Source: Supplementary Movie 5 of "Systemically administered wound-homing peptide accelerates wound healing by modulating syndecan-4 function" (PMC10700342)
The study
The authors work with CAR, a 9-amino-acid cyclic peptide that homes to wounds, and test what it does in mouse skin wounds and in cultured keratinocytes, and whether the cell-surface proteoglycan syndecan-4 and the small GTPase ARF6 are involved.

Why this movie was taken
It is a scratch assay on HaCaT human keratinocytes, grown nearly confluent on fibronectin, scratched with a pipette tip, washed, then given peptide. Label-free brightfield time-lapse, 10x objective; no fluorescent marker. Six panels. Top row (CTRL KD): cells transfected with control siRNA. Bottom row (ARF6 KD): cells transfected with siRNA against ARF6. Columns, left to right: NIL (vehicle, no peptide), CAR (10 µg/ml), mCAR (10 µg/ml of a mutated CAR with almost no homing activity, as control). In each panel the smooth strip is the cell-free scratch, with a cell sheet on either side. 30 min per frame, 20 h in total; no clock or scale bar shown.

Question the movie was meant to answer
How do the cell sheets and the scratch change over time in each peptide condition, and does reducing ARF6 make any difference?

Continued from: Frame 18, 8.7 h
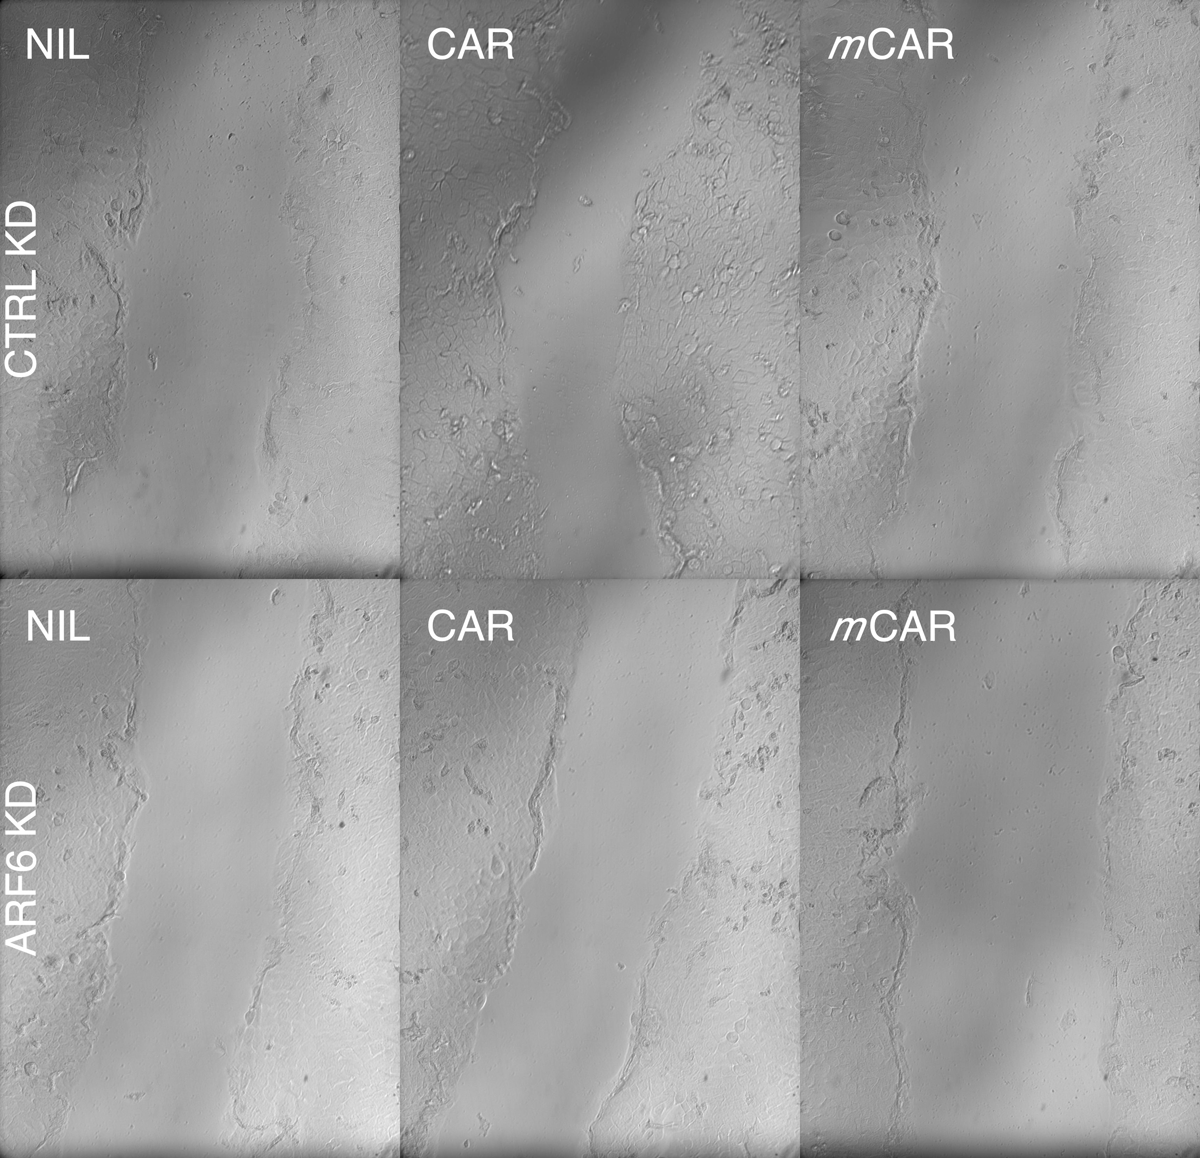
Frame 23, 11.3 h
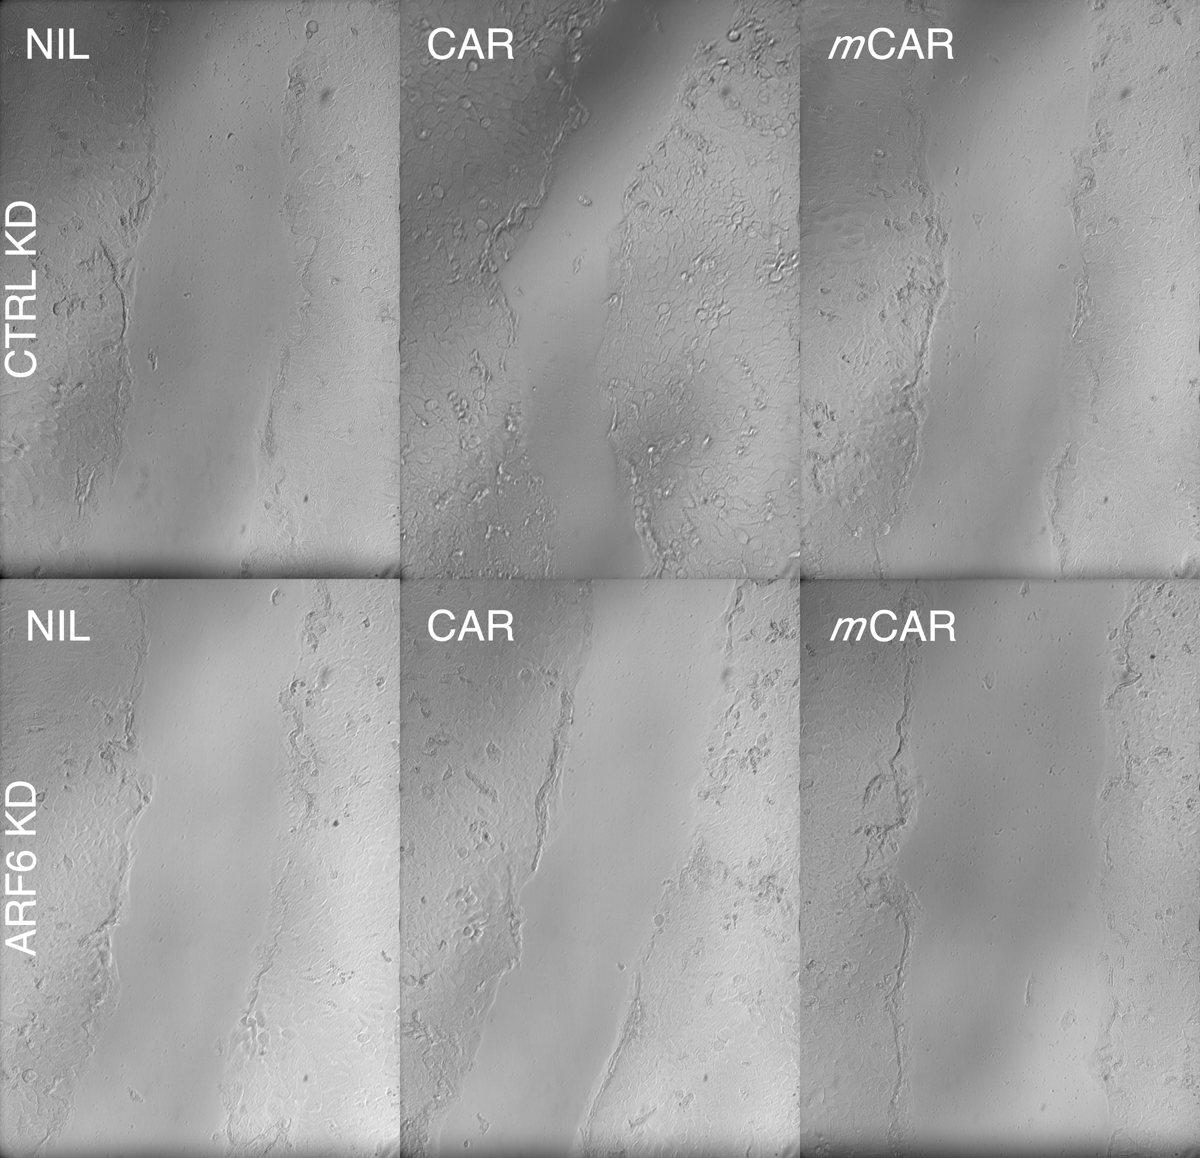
The control-siRNA CAR wound now pulls ahead of its vehicle neighbour as well as mCAR, the first interval in which it clearly does. It does so by slowing less: the control vehicle sheet drops to about a third of its previous pace, while the CAR sheet keeps roughly two thirds. The CAR gap narrows by about a quarter overall and by roughly a third at its upper end, where both fronts advance about a cell width while debris on the fibronectin stays put. The flat front of spread, polygonal cells moves as one sheet, and the remaining ridge on that side travels with it. Near the dent in the opposite margin, still folded tissue gains little, so progress follows how well the cells have spread. Adhesions that keep turning over could sustain this advance, though the earlier unrolling still contributes.

The control vehicle and mCAR sheets creep on by a third to half a cell width per side. With ARF6 depleted, all three sheets creep at a similar rate, CAR slightly ahead of vehicle but well behind control CAR. This fits an ARF6 requirement without proving it.

The round pair behind the control mCAR margin has flattened back into the sheet, supporting the earlier reading of mitosis.

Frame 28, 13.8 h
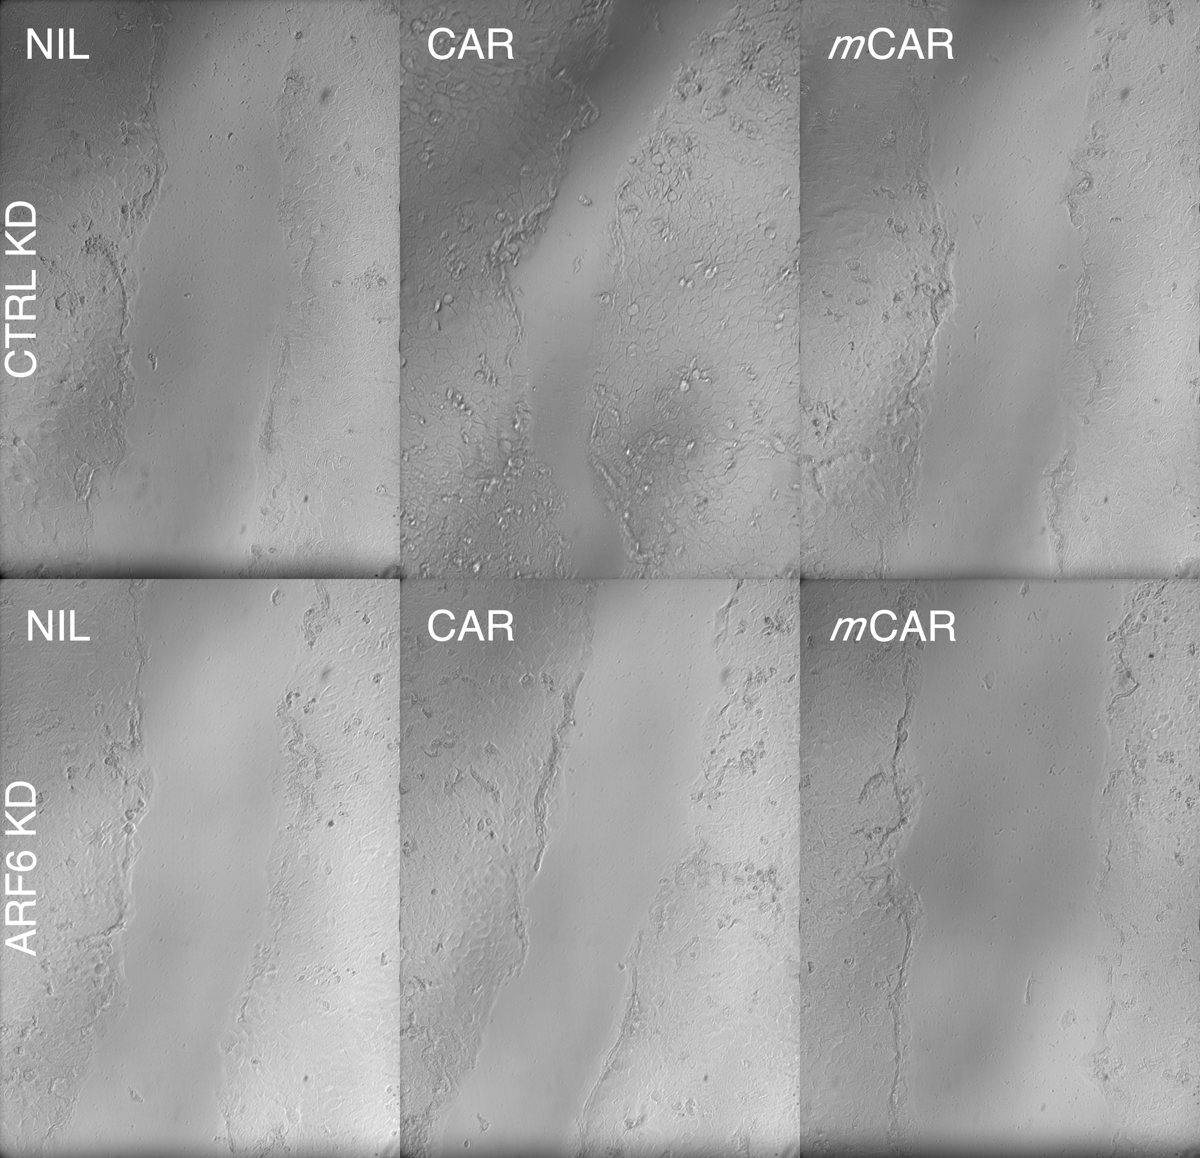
The control-siRNA CAR keratinocytes keep the lead they took by 11.3 h, while the other control sheets nearly stop. Both CAR margins move in by about a cell width, and the gap loses more than a third of its width above and below the former dent. The lagging stretch at the dent now gains ground too, but only a fifth or so, and the fold there is carried toward the gap along with the spread polygonal cells. The rows behind stay continuous as the front moves, so the sheet is probably still pulled and coupled through its junctions.

The control vehicle and mCAR sheets gain less than a quarter of a cell width per side, as if they had returned to rest with the wound still open. With ARF6 depleted, CAR again only matches vehicle, whose front has filled out beside one fold; both still creep, and mCAR hardly moves. A sustained CAR advance only when ARF6 is present fits continued integrin recycling and adhesion turnover. However, these are single wounds, and the disrupted flanks of the control CAR wound still complicate the comparison.

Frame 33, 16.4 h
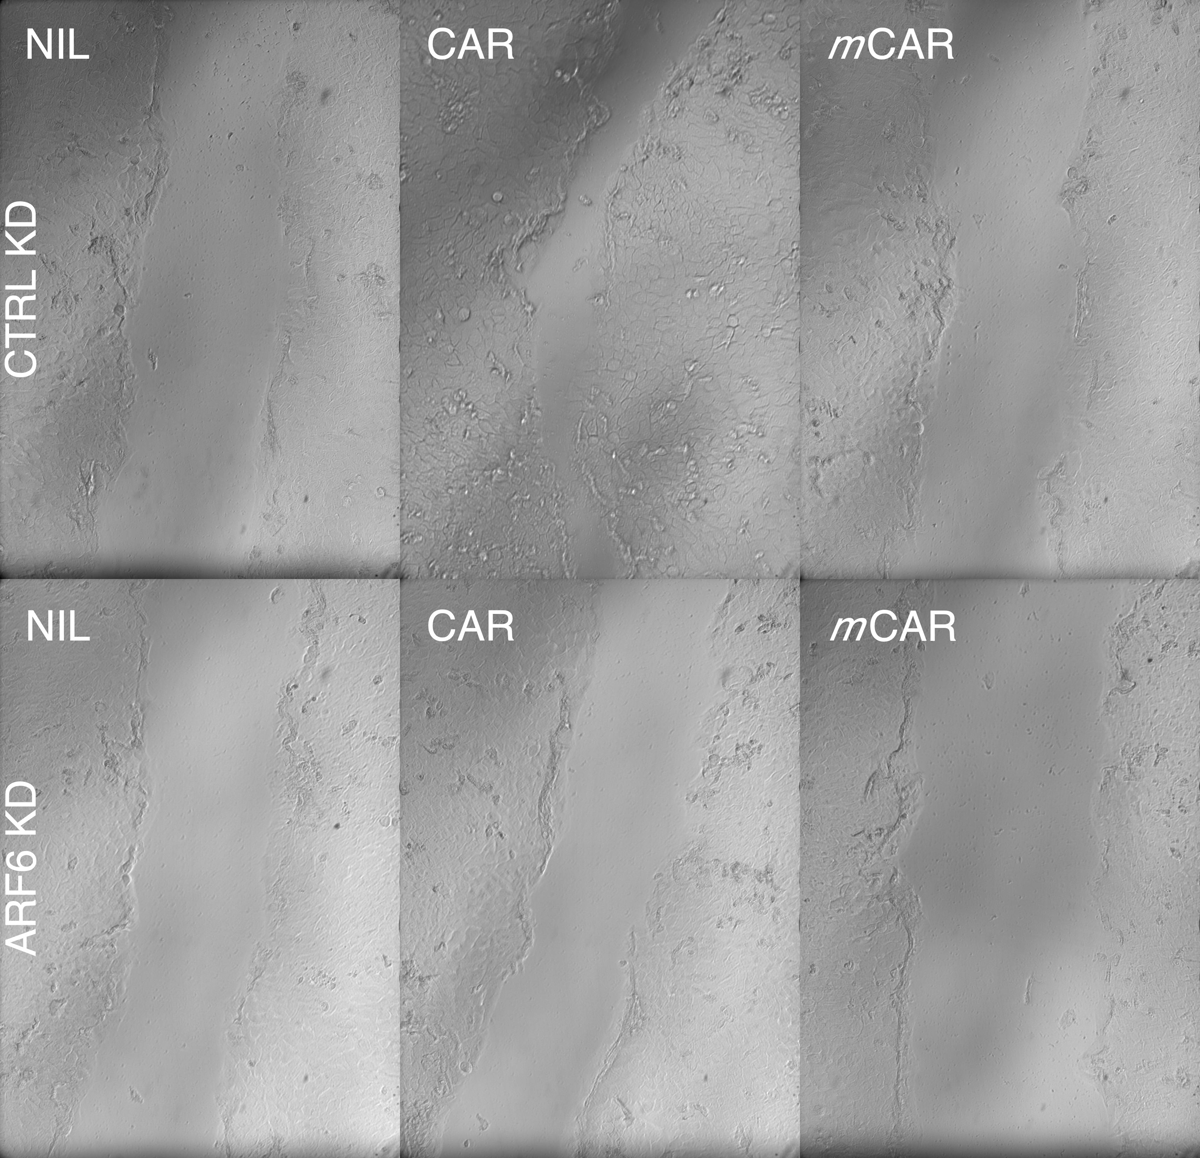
The control-siRNA CAR sheets are closing in on each other, while the other five wounds creep or stand still. Where the gap was already narrowest, it loses about half of its width or slightly more, leaving a strip about one or two cells wide, with no clear contact between the fronts yet. Spread cells now extend past the long fold on one flank, and the fold breaks into pieces as it is carried forward. These keratinocytes probably crawl out on new fibronectin adhesions while the folded tissue is absorbed into the sheet. A cluster of rounded cells behind that margin also thins out, through re-spreading or detachment, and polygonal outlines take its place. The dented stretch gains less.

Control vehicle and mCAR margins advance by a small fraction of a cell width. With ARF6 depleted, CAR gains slightly along its ridge but stays close to vehicle, and mCAR is nearly still. The lead thus persists only with CAR and ARF6 together, consistent with ARF6-dependent adhesion turnover. The ARF6-depleted vehicle and CAR wounds started just as narrow, so starting width does not explain the lead over them; the disrupted flanks of the control CAR wound still temper that reading.

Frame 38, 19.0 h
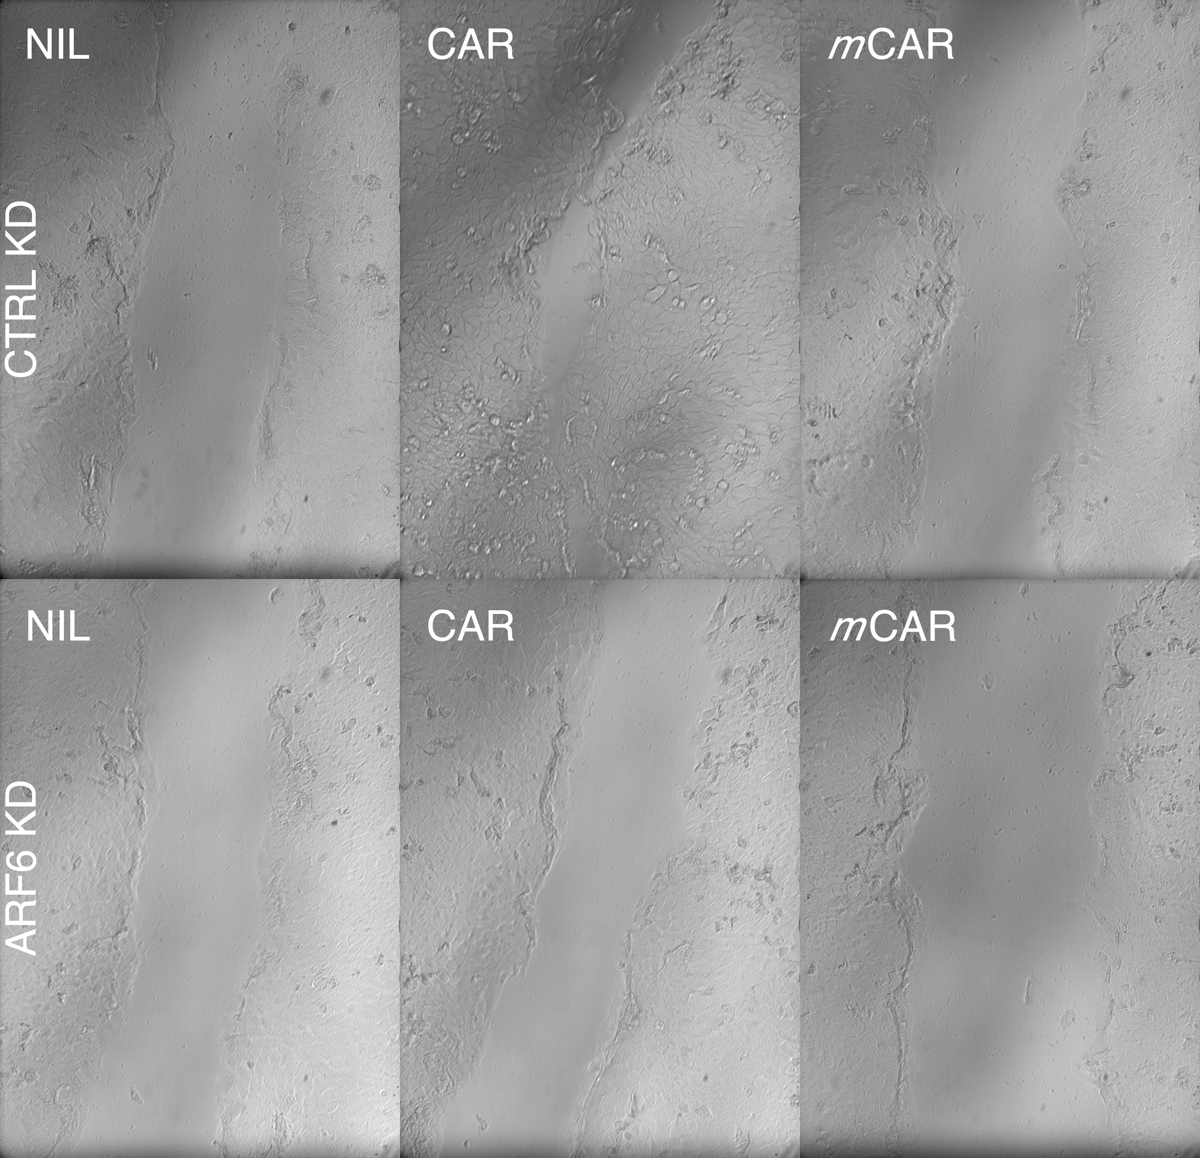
The control-siRNA CAR sheets have met. Contact comes first in the lower stretch, where the gap was narrowest at 16.4 h: the fronts touch at about 17.4–17.9 h, and by 19.0 h cells lie continuously across it. Higher up, the folded margin and the opposite spread front close their channel until they nearly touch or just meet. This splits the wound into remnants: a pocket a few cells across between the two contacts, a small slit below and a wedge still open above. Together they cover less than half the bare area left at 16.4 h. Whether new cadherin junctions have formed, which normally stops lamellipodial protrusion on contact, cannot be seen here.

More rounded cells stand out within this sheet. At least two, next to the upper front, round up, become pairs within half an hour and flatten again, so they are probably mitoses. Others may be extruded or dying.

The other wounds remain wide open. Control vehicle and mCAR barely move. Among ARF6-depleted sheets, vehicle advances by up to about a cell width along one upper margin, at least matching CAR, while mCAR creeps. CAR's lead still depends on ARF6 being present, consistent with sustained integrin recycling.

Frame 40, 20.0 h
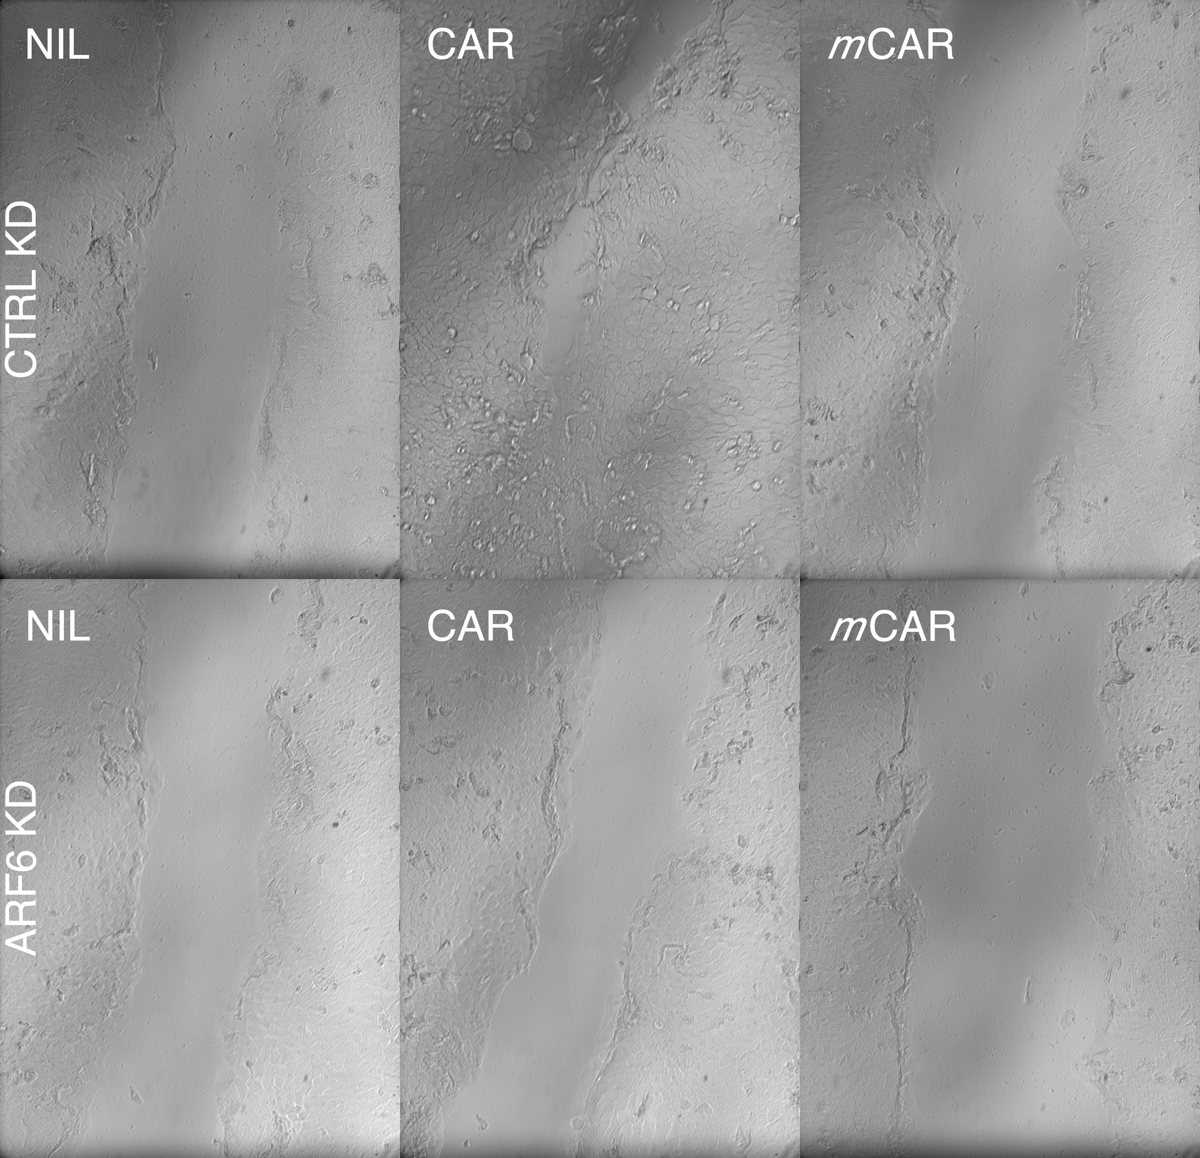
The control-siRNA CAR sheets are finishing closure from both ends of the remaining pocket. The upper channel, nearly shut at 19.0 h, now looks like a thin raised seam where the folded margin presses against the opposite spread front. Below the pocket the cells already lie continuously from side to side. The pocket itself shrinks by perhaps a quarter but stays open, as do a wedge above the seam and a trace of the slit below, so the wound is not fully healed. Contact probably lets cadherin junctions form and quiets protrusion there, but the junctions cannot be seen, and at the seam the two edges may only abut. Rounded cells remain common in this sheet; some have divided, but others may be dying, so faster closure does not mean that all its cells are healthy.

The other five wounds barely change in this hour and remain wide open. Across the movie, only CAR with ARF6 present brings the sheets together, while CAR without ARF6 tracks vehicle, although both those wounds started as narrow as the control CAR wound. That supports CAR sustaining migration through ARF6, probably by integrin recycling, although one wound per condition and the disrupted flanks of the CAR sheet leave the size of the effect uncertain.

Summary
HaCaT keratinocytes close a scratch by moving as connected sheets. Cells at the margin crawl over fibronectin, pull the rows behind through their junctions, and need adhesions to turn over. Thin flat fronts could be seen ahead of the folds, but adhesions and junctions could not, so that machinery is inferred. At 0.0 h all margins were torn and often folded. By 0.5 h some were already creeping, and by 2.1 h all six sheets advanced at similar speed. The ARF6-depleted sheets braked first, from about 3.6 h. The control vehicle sheet nearly matched CAR until 8.7 h, then slowed sharply and almost stopped by 13.8 h, as mCAR did. Control CAR keratinocytes kept moving and pulled ahead from 11.3 h. Their fronts first met in the lower stretch at about 17.4–17.9 h and formed an upper seam by 20.0 h, leaving a pocket between and small openings at the ends. The vehicle, mCAR and ARF6-depleted CAR gaps ended at about half their starting width, and ARF6-depleted mCAR at about 70%.

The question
The movie answers the question partly. With ARF6 present, CAR brings the sheets together along much of the wound by 20.0 h, whereas vehicle and mCAR leave about half the gap. With ARF6 depleted, CAR only matches vehicle. The 8.7, 16.4 and 20.0 h frames show this best, because the difference emerges late. ARF6 depletion does not stop migration: without peptide the sheet slows earlier but creeps on longer, closing a similar fraction of its gap, and CAR's advantage is lost. This fits CAR acting through ARF6. The control CAR gap began about an eighth narrower than its vehicle's, but no narrower than the ARF6-depleted vehicle and CAR gaps, and its margins travelled farthest. In the companion movies, CAR also nearly or fully closes wounds of similar starting width to vehicle, and not when syndecan-4 is depleted. Still, this movie has one wound per condition, the control CAR flanks were disrupted, and knockdown and integrin recycling are not shown.

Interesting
First, CAR acts late: it sustains the advance here rather than speeding its start. In a companion movie without knockdown, CAR kept pace with vehicle until about 8 h and then accelerated, so it may delay the sheet's return to rest or trigger a later phase. I am fairly sure of the timing, unsure which applies; tracking cells in replicate wounds, with CAR added or washed out at different times, would test it.

Second, rounded cells are common in the control CAR sheet from the start and conspicuous at 19–20 h. At least two rounded up, became pairs and flattened within an hour or so, probably dividing; others could be extruded, dying or part of a damaged culture. Sharper cell outlines in this panel also make them easier to see. I am sure of their presence, unsure of a CAR effect. Phospho-histone H3 and cleaved caspase-3 staining, with mitomycin C to block division, would separate these.

Third, mCAR sheets travel less far than vehicle in both rows, most clearly with ARF6 depleted. Chance is likely, but mCAR might retain some inhibitory activity. In a companion movie mCAR closed more than vehicle, which favours chance. My confidence in an effect is low; replicated dose series with a scrambled peptide and syndecan-4 knockdown would test it.

